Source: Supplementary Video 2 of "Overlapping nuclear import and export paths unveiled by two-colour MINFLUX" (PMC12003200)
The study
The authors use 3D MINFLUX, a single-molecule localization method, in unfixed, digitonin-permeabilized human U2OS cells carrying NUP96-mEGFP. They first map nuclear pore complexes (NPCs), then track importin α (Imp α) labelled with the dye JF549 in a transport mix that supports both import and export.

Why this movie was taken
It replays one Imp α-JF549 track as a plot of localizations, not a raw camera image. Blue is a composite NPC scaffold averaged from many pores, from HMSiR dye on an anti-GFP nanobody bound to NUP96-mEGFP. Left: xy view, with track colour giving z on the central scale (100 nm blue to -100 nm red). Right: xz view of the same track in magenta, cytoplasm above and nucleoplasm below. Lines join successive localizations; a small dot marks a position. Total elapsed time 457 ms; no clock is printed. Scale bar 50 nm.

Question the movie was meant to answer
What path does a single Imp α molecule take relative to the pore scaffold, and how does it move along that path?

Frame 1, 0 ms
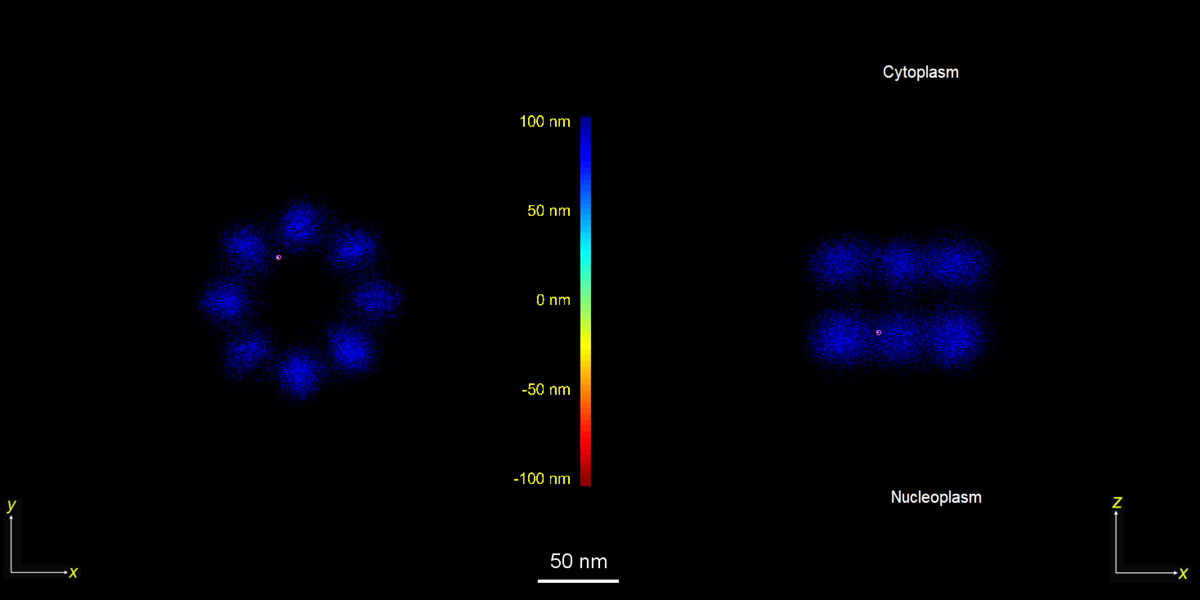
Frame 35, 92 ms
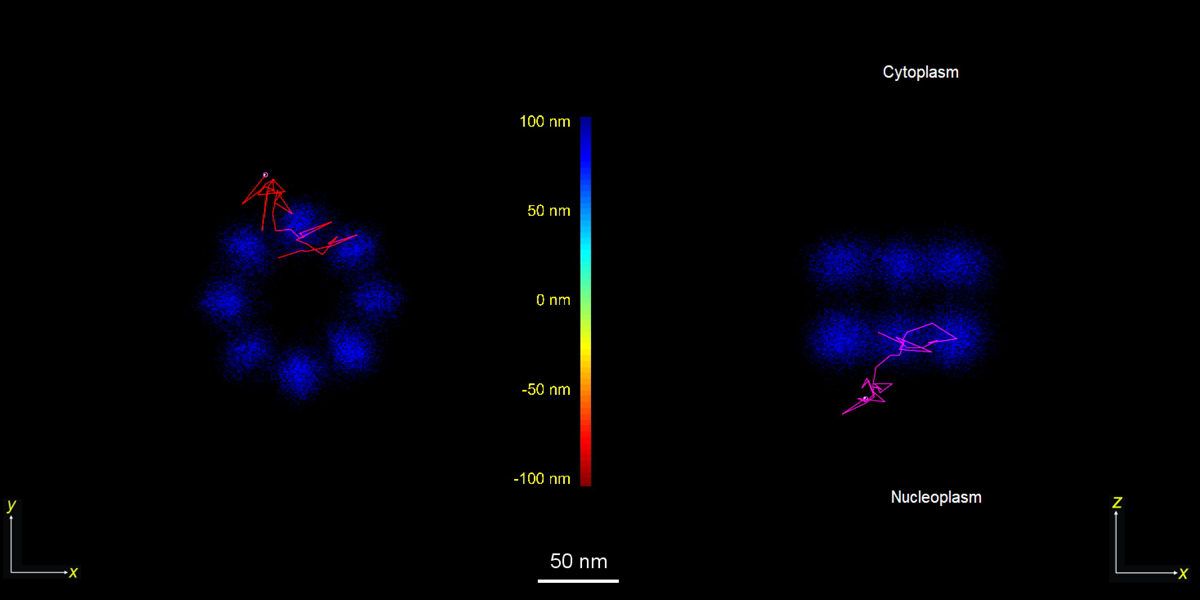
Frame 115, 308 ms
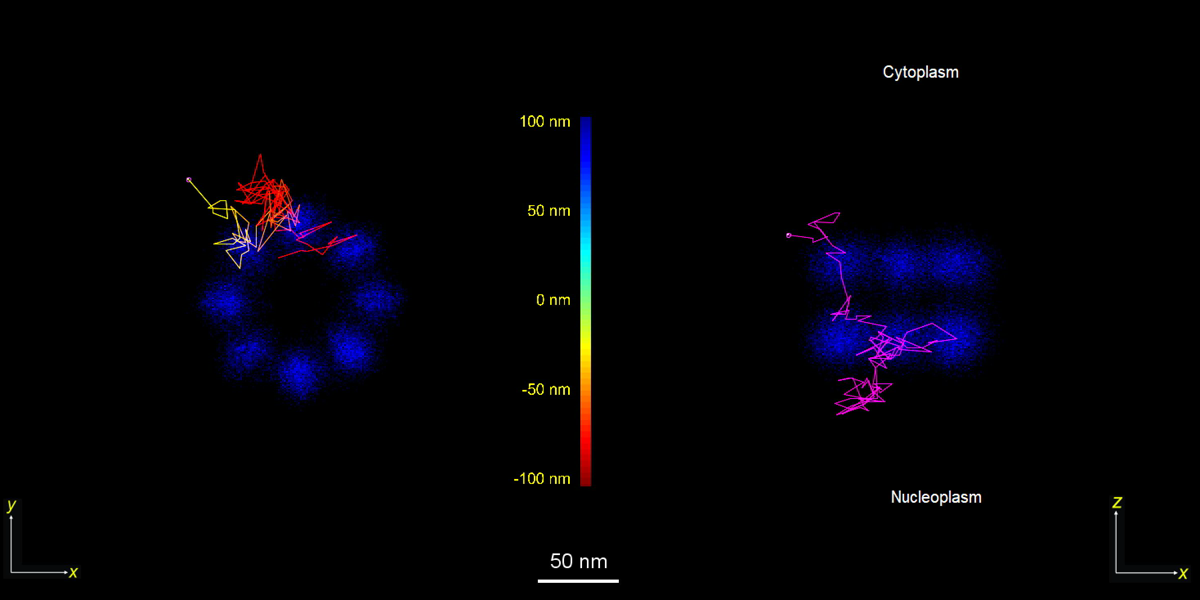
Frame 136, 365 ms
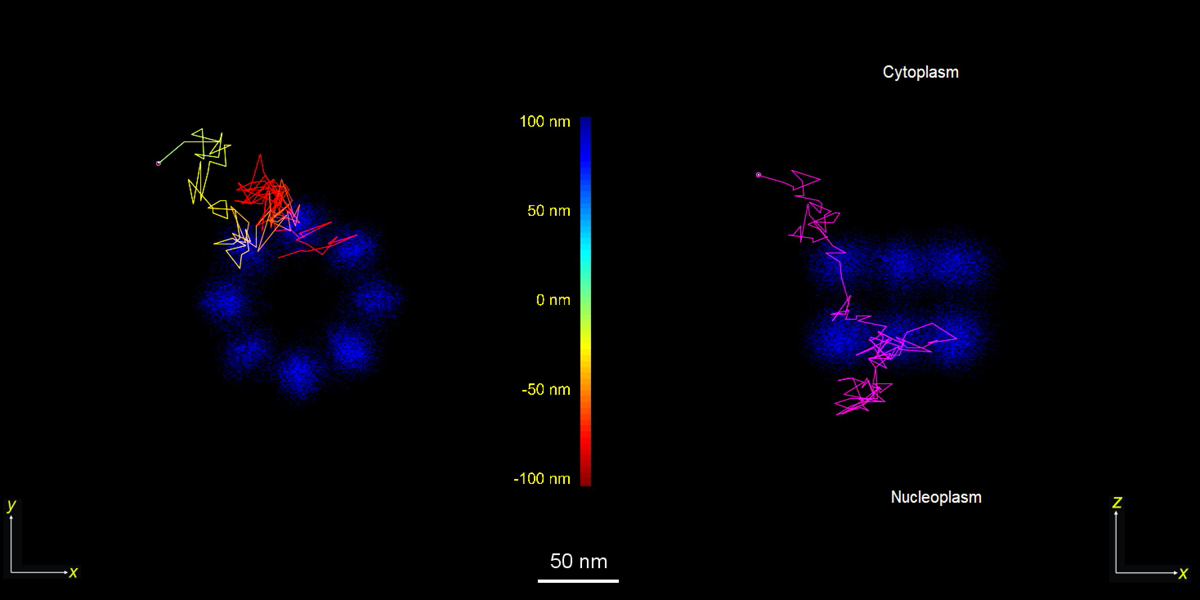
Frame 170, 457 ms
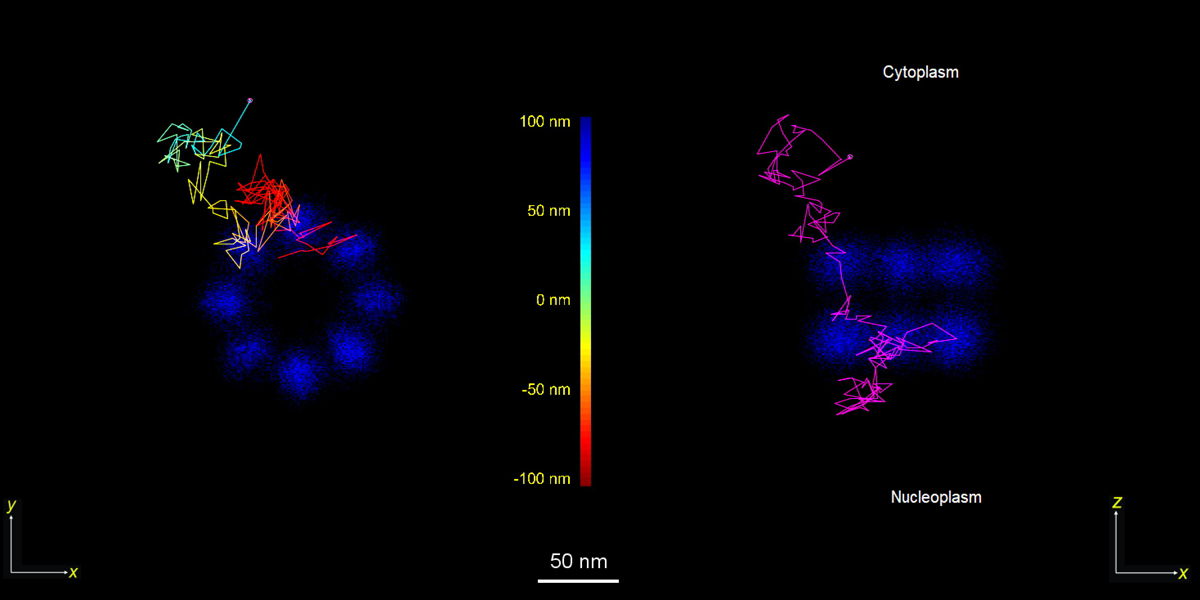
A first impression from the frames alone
Imp α exports at about the radius of NUP96, far from the pore axis. Seen in frames: by 308 ms Imp α has passed from the nuclear to the cytoplasmic side next to one NUP96 cluster, about 43-57 nm off-axis (from the notes), and the whole track leaves the central channel empty. Established: transport receptors bind FG repeats, and these are anchored around the scaffold wall. The open channel is reported at about 28 nm radius in other human cells, so the plotted radius is hard to reconcile with a soluble passage. Inference: this is either a wall-hugging export route or an outward placement error on a real peripheral route.

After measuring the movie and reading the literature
One export track drawn at the pore wall
One featured molecule track shows importin alpha leaving the nucleus about as far from the pore's centre as the ring protein NUP96, where electron microscopy of other human cells shows wall rather than open channel; the paper already plots this edge-hugging path, and whether the extra distance is real or position error is untested.

The test that would settle this, crossing radii of many tracks each against its own pore, cannot be run from the movies. What follows concerns one export track.

The nuclear pore is a tube through the nuclear envelope. Its wall is a protein scaffold that includes the NUP96 rings; FG repeats in the lumen carry transport receptors across. The first reader noticed importin α leaving the nucleus beside a NUP96 cluster rather than through the lumen.

The pixels agree. The marker was followed in both views, and the two readings of x matched in 199 of 200 frames. On its last passage between the rings, frames 85-101, the molecule averages 51 nm from the axis by the scale bar and crosses the midplane at 44-50 nm. The bar draws the NUP96 ring at 45 nm where the paper measures 51; rescaled, the passage averages 58 nm. By the bar, 22 of 32 positions within 25 nm of the midplane lie outside the ring radius and none within 28 nm of the axis.

The other movies do not make this a rule. Only 1 of 3, an abortive export, lies as far out; the import and abortive import tracks run inside the ring, and the import has about 14 of 77 points within 28 nm. None is a second complete export.

In other human cells the channel is 57 nm wide and the membranes 105 nm apart, so this path falls in inner-ring protein or at the membrane. My favoured reading is an off-axis crossing pushed outwards by placement error. The measurements pull both ways. Errors of the stated size cannot carry a molecule there from 23-28 nm, but they hardly do so from 40 nm either (P=0.017 by bar, 8e-5 rescaled); agreement needs about twice that error. The track was also chosen for being extreme, one of 23 exports, which weakens the case against a narrow true annulus. The paper's own points far outside the ring at midplane heights suggest misplacement, or molecules beside a curved envelope. Size and cause of the error are untested.

The paper reports the main point: Fig. 3c,d is this track, and the text calls export peripheral, off-axis and octant-confined without excluding scaffold contact. Its 23 nm radius is a volume-corrected density peak over 2,678 tracks; this example sits at about twice that. I found no per-track crossing radius, but Extended Data Fig. 7 and the scaffold-alignment figures were not opened as images. What remains is a caveat on one track, not a new route.

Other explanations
1) True route in the scaffold-wall zone near 50 nm, about 10%. For: recurs in the abortive export (1 of 3 movies) and several Fig. 3k exports reach that radius by eye; stated errors alone do not bring the track well inside it. Against: in situ structure puts protein and membrane there; import and abortive import do not go there.
2) Mostly placement error, true path in the paper's 23-30 nm annulus, about 20%. For: the paper's population peak; the track is selected; the single pore's error is unknown. Against: needs a 20-30 nm shift, several times the stated errors, unless the pore was tilted, deformed or wrongly assigned.
3) Drawing fault in the movie, about 3%. For: xy bar, z spacing and colour scale are inconsistent. Against: Fig. 3c,d show the same relation to the ring; a common scale error cannot change the ratio to the ring.
4) Detection bias, about 7% as a main account: rapid axial passages missed. The authors cannot rule out missed rapid events, but it does not explain a radius beyond the channel.

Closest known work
Nearest, opened: PMC12003200 (source). Same track, peripheral export already reported and plotted. Left over: only a measured radius for this one track, and its mismatch with the 23 nm annulus and with the in situ channel size; no new route.
PMC8550940 (passages): human pore in cells, 57 nm channel, 105 nm between membranes; supplies the physical conflict, no tracks.
PMC10802689 (passages): live HeLa, receptors use the channel periphery around a 7 nm nearly vacant axis; same preference, but within the channel.
PMC13343124 and PMC12143695 (passages): commentary repeating annular, single-spoke paths; no radius conflict raised in what I read.
PMC8820391 (Chowdhury 2022): could not be opened; the source paper cites it for about 30 nm transport radius.
PMC7198523 (abstract only): membrane proteins in peripheral channels; different cargo.

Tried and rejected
First marker-tracking script failed on one undefined frame; rewritten. Colour bar rejected as a z readout. A single rescaling of all axes is not fully justified, since xy and z shortfalls differ, so both scales are kept. Polar plots, Fig. 4e and Extended Data points were read by eye, not digitised. The simulation treats localizations as independent, ignores tilt and ellipticity, and uses an assumed shared error. Chowdhury 2022 could not be opened. An earlier draft quoted a 69 px scaffold reading and a ratio up to 1.12; neither was supported, and both are corrected.

